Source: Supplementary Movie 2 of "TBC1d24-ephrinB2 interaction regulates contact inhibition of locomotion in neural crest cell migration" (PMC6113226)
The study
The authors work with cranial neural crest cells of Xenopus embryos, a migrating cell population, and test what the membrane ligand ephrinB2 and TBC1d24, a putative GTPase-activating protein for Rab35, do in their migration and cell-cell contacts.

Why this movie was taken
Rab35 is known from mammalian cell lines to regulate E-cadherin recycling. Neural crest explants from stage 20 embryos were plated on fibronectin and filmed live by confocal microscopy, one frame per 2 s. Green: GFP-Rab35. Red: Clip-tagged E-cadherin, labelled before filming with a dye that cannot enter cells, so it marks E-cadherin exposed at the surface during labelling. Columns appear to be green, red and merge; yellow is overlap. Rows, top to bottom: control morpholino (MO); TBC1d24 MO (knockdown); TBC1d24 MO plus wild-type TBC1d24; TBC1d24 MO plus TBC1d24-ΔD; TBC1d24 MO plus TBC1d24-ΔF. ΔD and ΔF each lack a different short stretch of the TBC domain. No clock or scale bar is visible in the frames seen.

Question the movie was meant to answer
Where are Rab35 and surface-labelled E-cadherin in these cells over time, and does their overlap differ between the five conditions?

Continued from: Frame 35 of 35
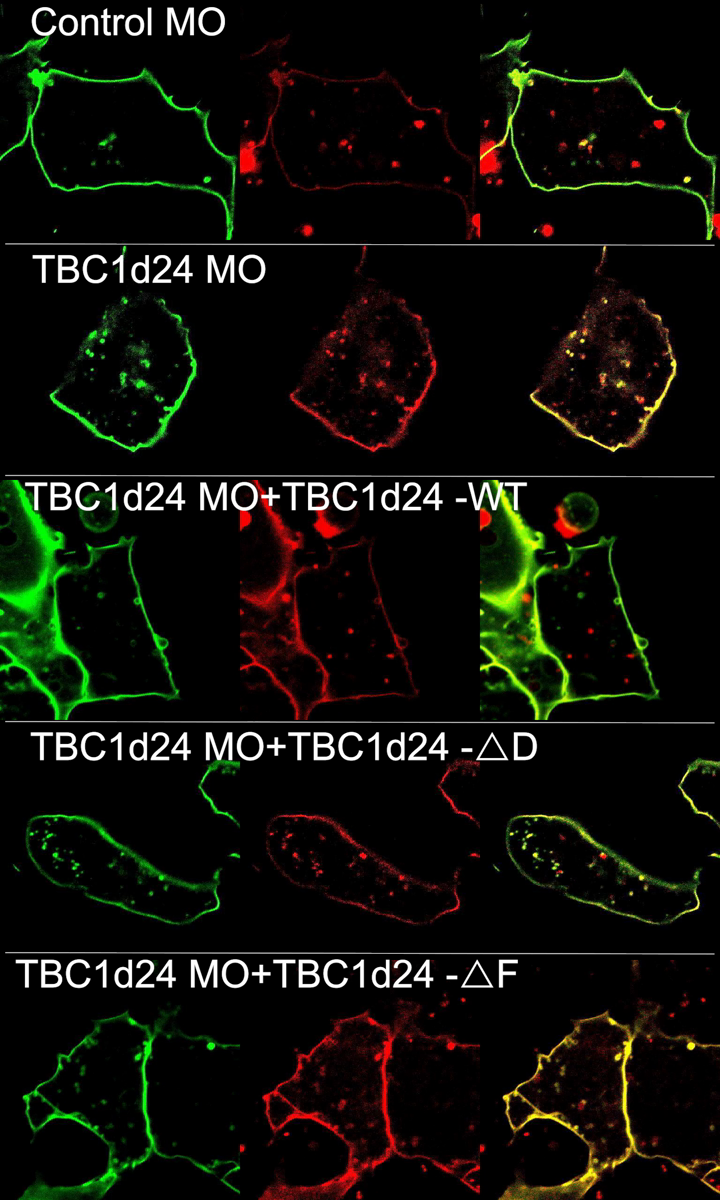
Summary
Neural crest cells probably adjust cell-cell adhesion by internalising E-cadherin, then recycling or degrading it. In mammalian lines, active Rab35 on membranes regulates that recycling until a GAP switches it off. Here both proteins shared the plasma membrane in every condition throughout, while internal endosomes differed from the start. Control E-cadherin puncta were mostly Rab35-poor, and knockdown puncta usually carried both proteins. Wild-type TBC1d24 largely restored separation, but ΔD and ΔF did not.

These differences lasted the whole 54 s while endosomes moved within seconds. The knockdown cell's central endosomes condensed by about 22 s, loosened by 30 s, regathered by 34 s and separated again by 50 s, when one double-labelled piece travelled toward the margin. The control's central Rab35 cluster compacted, faded and only partly regrouped. ΔD vesicles lined up in an arc inside a membrane dent around 42 s, and both then resolved together. Clustering is probably reversible tethering and motor transport, although focus may contribute. Cell contacts held, but edges moved: the knockdown cell's flank pulled inward, the rescue cell's free edge notched beside its neighbour, and a double-labelled bulge grew at a corner of the control cell.

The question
The movie answers the location question well, but the comparison only partly. Rab35 and labelled E-cadherin occupy the plasma membrane and internal vesicles in all five conditions. Rab35 was detected on about 36% of E-cadherin spots in the control, 90% in knockdown, 32% in the spread wild-type-rescue cell, 93% with ΔD, and 78% and 48% in the two ΔF cells; chance overlap was 4-27%. Relative to each cell's plasma membrane, the typical spot carried almost no Rab35 in the control and rescue cells but nearly the membrane's proportion in the knockdown, ΔD and better-labelled ΔF cells, so overall expression alone does not explain the difference. The rule is not absolute: control vesicles near the margin stay double-labelled, and one large ΔD vesicle stays mostly Rab35-poor. A control cell in the companion ephrinB2 movie also shows low overlap (about 16%). The pattern fits TBC1d24 limiting Rab35 on E-cadherin endosomes through its TBC domain, directly or indirectly: mammalian TBC1D24 lacks the usual catalytic arginine and bound ARF6 but not Rab35 in one study (PMC7015432). Few cells and different cell contacts limit the comparison. GTP state and recycling are not shown.

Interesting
First, the wild-type-rescue cell kept a Rab35-rich vesicle, hollow for most of the movie, whose rim also carried E-cadherin, at 80-95% of the plasma membrane's proportion early on and about 60% by the end. It could be a macropinosome made of surface membrane, since Rab35 promotes macropinocytosis in mouse fibroblasts (PMC5902610). The falling ratio might be sorting of E-cadherin out of it, but dye bleaching and loss of focus could contribute. I am confident that it is a vesicle, but not of its identity. Fluid-phase dextran uptake would test this.

Second, E-cadherin vesicles within one cell differ in Rab35, as the control and ΔD exceptions show. They may be recycling and degradative endosomes. The difference is clear, but this explanation is a guess. Co-imaging Rab11 and Rab7, with timed labelling, would test it.

Third, a double-labelled line grew from one edge of a ΔF cell across the base of its pointed tip, from about 18 to 34 s, and stayed to the end. It could be an ingrowing fold that might trap E-cadherin for uptake, a membrane tubule, or a thin process lying across the cell. I am sure of its growth from one edge, unsure of which it is and of any link to ΔF. Z-stacks with a membrane dye and an actin reporter, compared across many cells, would test both.

